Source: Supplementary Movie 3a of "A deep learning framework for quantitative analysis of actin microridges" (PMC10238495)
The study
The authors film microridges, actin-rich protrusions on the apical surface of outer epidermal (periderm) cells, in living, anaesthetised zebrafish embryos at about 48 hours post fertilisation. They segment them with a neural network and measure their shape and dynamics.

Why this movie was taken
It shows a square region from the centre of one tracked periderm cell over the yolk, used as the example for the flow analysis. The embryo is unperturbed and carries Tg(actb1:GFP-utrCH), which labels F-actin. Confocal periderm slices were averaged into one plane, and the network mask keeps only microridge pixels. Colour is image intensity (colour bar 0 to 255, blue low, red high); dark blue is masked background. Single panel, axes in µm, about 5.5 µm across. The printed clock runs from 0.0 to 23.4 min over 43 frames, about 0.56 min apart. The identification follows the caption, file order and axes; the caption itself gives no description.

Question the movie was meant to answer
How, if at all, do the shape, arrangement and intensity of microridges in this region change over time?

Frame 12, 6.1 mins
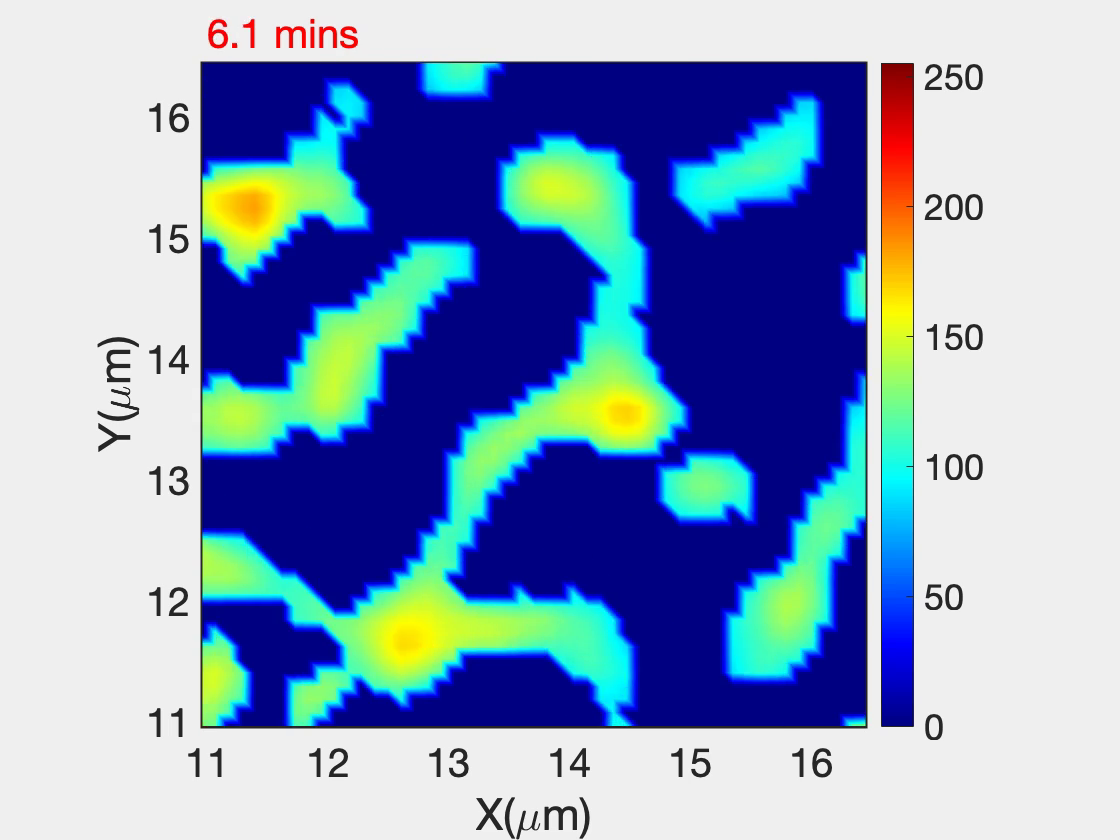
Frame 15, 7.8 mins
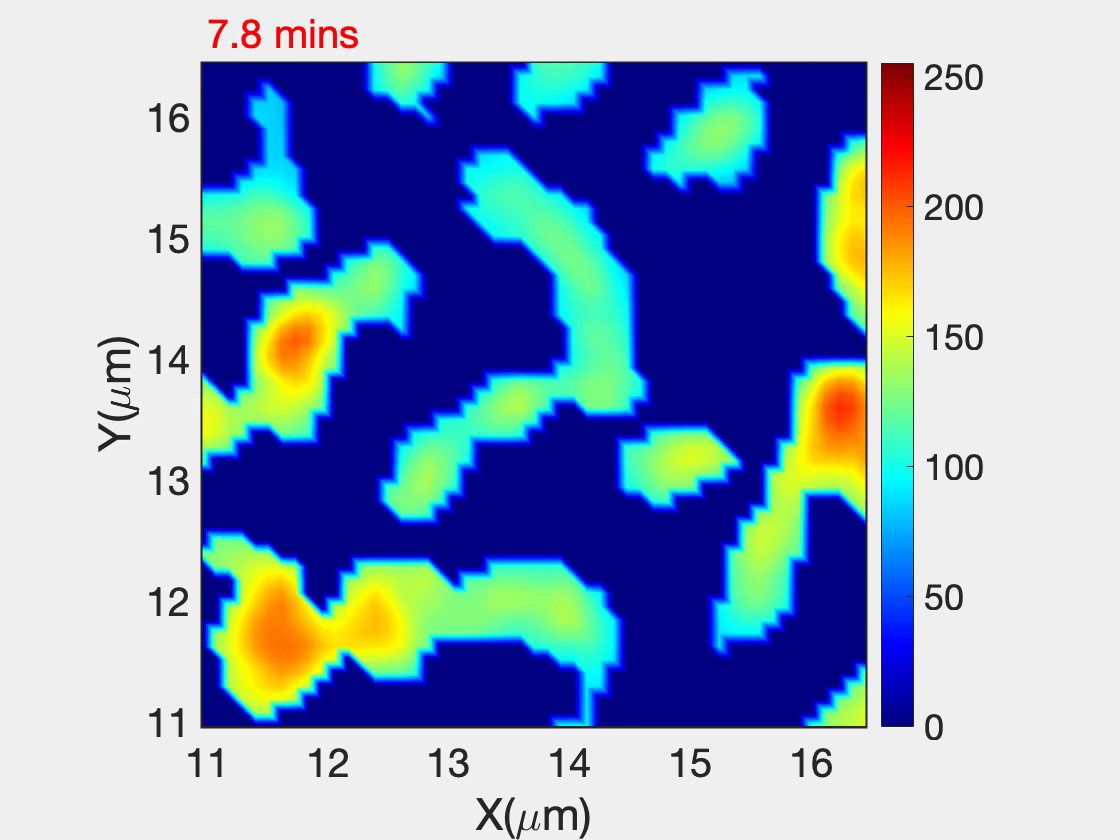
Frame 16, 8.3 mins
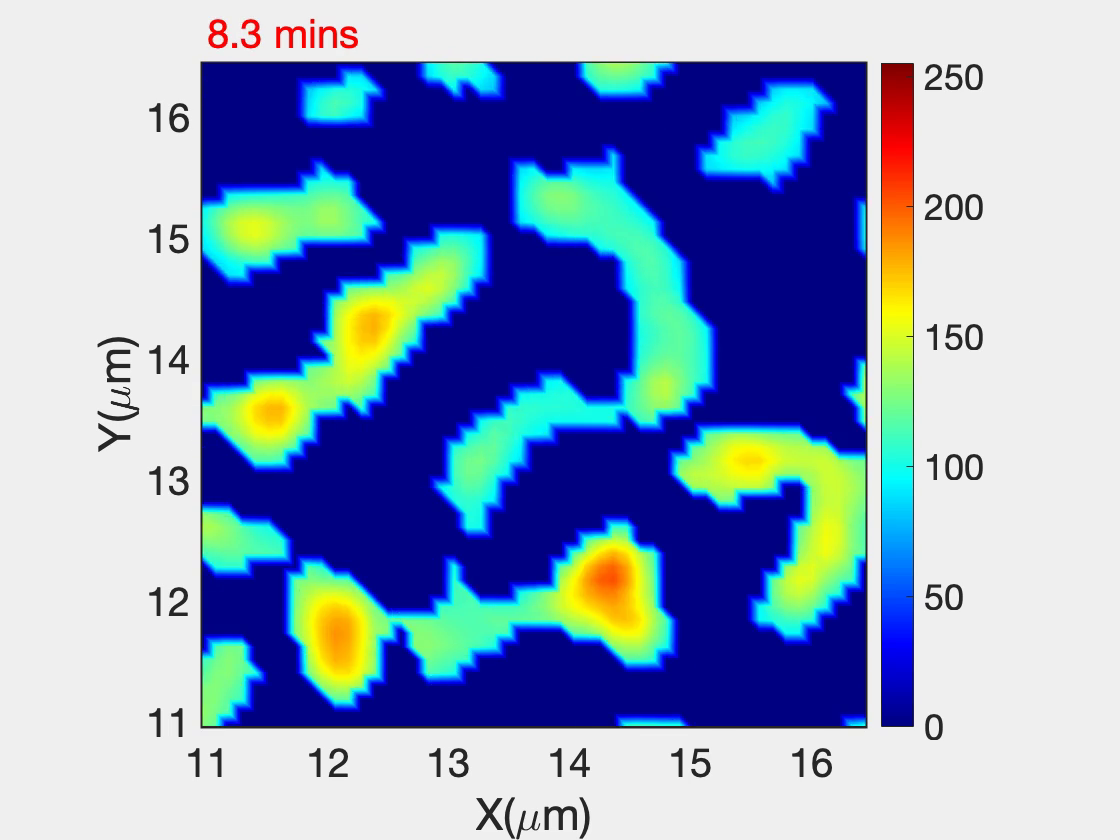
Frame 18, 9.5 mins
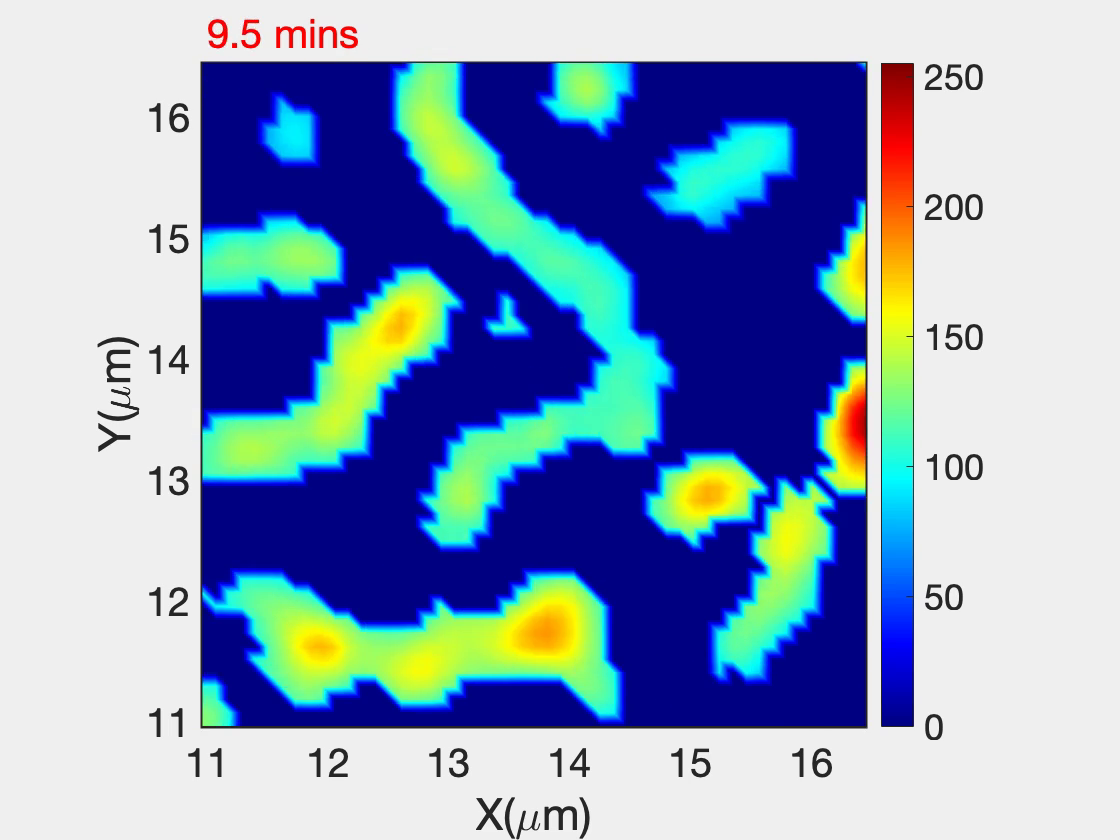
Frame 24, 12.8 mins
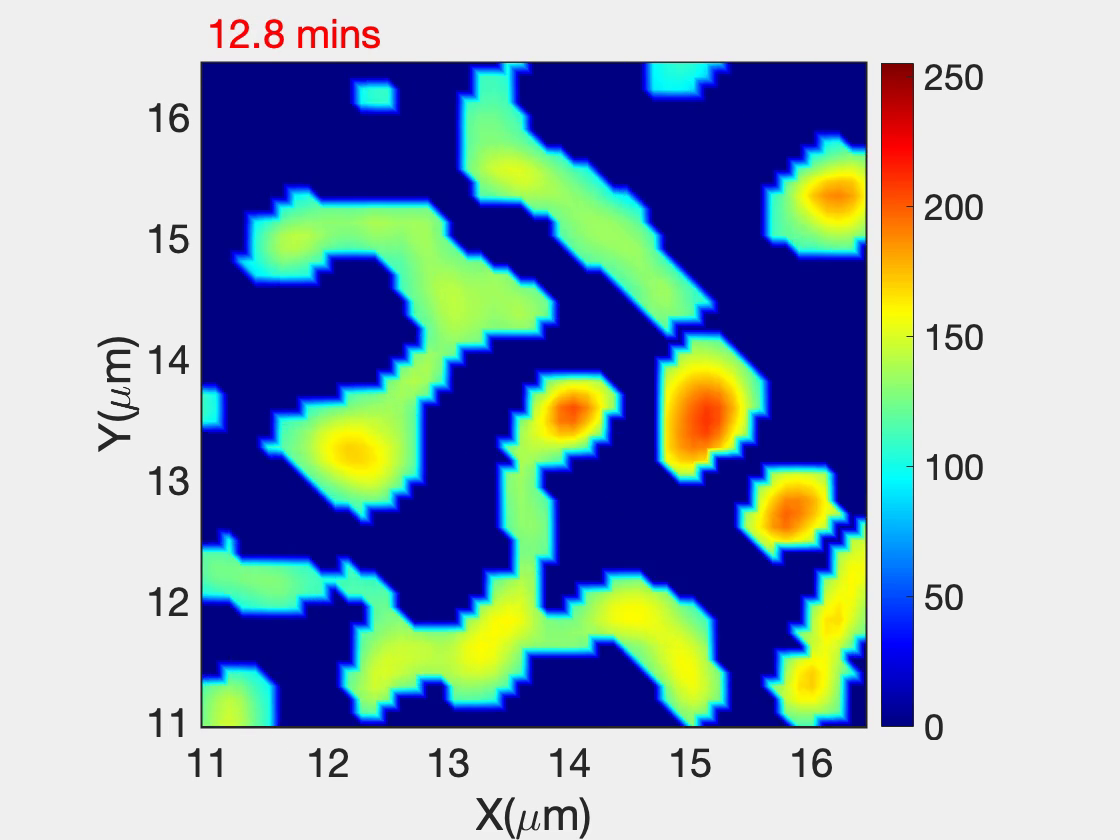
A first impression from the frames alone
An actin node appears in the valley while the adjacent arc thins to a thread, then the arc swells as the node goes. Seen: frame 18 has a faint isolated speck in the valley. Frame 19 has a round node near 155 about 0.2 µm from that site, attached to the left ridge, while the arc is reduced to a thread about 0.8 µm away. In frame 20 the node is gone and the arc is thick again, with a swelling near that place. In frame 21 the left ridge only points toward it. Inference: a ridge segment or its actin may be passed between two side-by-side ridges and returned within about a minute, which would be lateral exchange rather than end-to-end fusion. A new peg rising in the valley and collapsing is an alternative.

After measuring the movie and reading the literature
Brief actin spot between ridges, no exchange shown
In one event on one fish skin cell, a bright actin spot briefly joined a surface ridge and faded within about a minute, but the dimming of the neighbouring ridge was no larger than its usual variation, so passing of actin between the ridges is not supported.

The tests that would decide lateral exchange, photoconverted actin, a membrane marker, separate z-planes and faster frames, cannot be run on these files. What could be tested did not support it. This is one event in one cell. 

The coloured movie shows only pixels kept by a mask. The paper's Movie 1 shows the same cell unmasked at the same times and registers to this movie in 43 of 43 frames (r = 0.86-0.93). 

The node is in those images: 71, 103, 148 and 80 in frames 17-20. The speck in frame 18 belongs to a faint bridge already crossing the valley. The gain in frame 19 is the largest of 31 testable frames at that site, although the site was chosen for this event and is bright again in frame 24. 

The arc's thread is partly a threshold effect. Its mask narrows to about 0.05 µm, but underneath it dims by about a fifth and stays continuous. The whole-arc loss, -0.40, is within its usual variation (SD 0.41; 5 of 31 frames are lower) and under half of the node's gain of 1.03. The arc dims again in frame 21 without a comparable node. 

Exchange predicts opposite changes. Arc and node site instead correlate at +0.26 over 31 frames. Ridges around 11 transient nodes in the yolk cell changed by -0.140 on average, against -0.085 around quiet valleys (p = 0.52). Against my reading, 7 of those 11 showed dimming and their median was lower (-0.243 against -0.100), the index event has the signs exchange predicts, the test excluded that event, and no injected control was run. Six of the 11 nodes also fall in two frames, which suggests frame-level effects. The flank cell gave one event, too few to test. 

The simplest account, inferred, is a brief side connection at a ridge tip that held an actin cluster for one frame, with the arc fluctuating independently. The nearest study opened reports ridges bending, breaking and connecting, and photoconverted actin re-entering ridges within minutes. The source describes merging, splitting and mobile clusters; Fig. 5 shows this region only at 0 and 0.6 min, and Fig. 6 shows clusters in ridges. Neither paper describes exchange across a valley in the passages read. 

Native pixels are 0.1977 µm, stacks take about half a minute, and selected slices are averaged and resized, so focus, height, peg and branch cannot be separated. The event looks like ordinary remodelling.

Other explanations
1. Lateral exchange of actin and return: about 5%. For: the signs in frame 19, the swelling in frame 20, the pooled median above. Against: the arc deficit is under half the node gain and within noise; left ridge (+0.25) and valley below (+0.40) rise too; the arc dims without a node in frame 21; no detected coupling, and positive correlations of core and flank at random points (+0.21 yolk, +0.13 flank). 
2. Focus, z-average or motion effect: about 25%. For: native pixel 0.1977 µm, so the node is 2-3 pixels wide; stacks take about 0.5 min; periderm slices are chosen automatically and averaged; crops are resized; frame brightness varies 80-104; frame 19 looks low in contrast; 6 of 11 transient nodes fall in two frames. Against: the rise is local after normalisation, with a precursor in frame 18. 
3. Segmentation artefact: excluded for the node, contributes to the arc thread.

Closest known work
Nearest, opened in passages: PMC4309568. Same label and tissue; microridges bend, merge, break and connect, and photoconverted actin spreads within minutes and re-enters ridges, possibly through the cytosolic pool. It differs in showing no valley node in the passages read. PMC10238495 (source, opened): same cell, mobile clusters, merging and splitting. PMC4895443 (opened): short ridges fuse, filmed every 12 min. PMC6704121 (opened): ridges begin as Arp2/3-dependent punctae, earlier stage. PMC7535935: seen in search, not opened. The myosin fission/fusion paper cited as ref. 13 was searched for and not found, so not opened. Left as new: only the detail of one short-lived spot on a side bridge in a valley at 0.56 min resolution.

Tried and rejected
Mask artefact as cause of the node (rejected). Drift in frames 18-21 (0.17 µm or less). Reciprocal dimming around transient nodes (not detected, 11 events and 1 event; weak test). Node-arc anticorrelation (r = +0.26, fixed arc region, 31 frames). The straight-axis arc trace in a check was set aside: its mid-part is contaminated by the node.

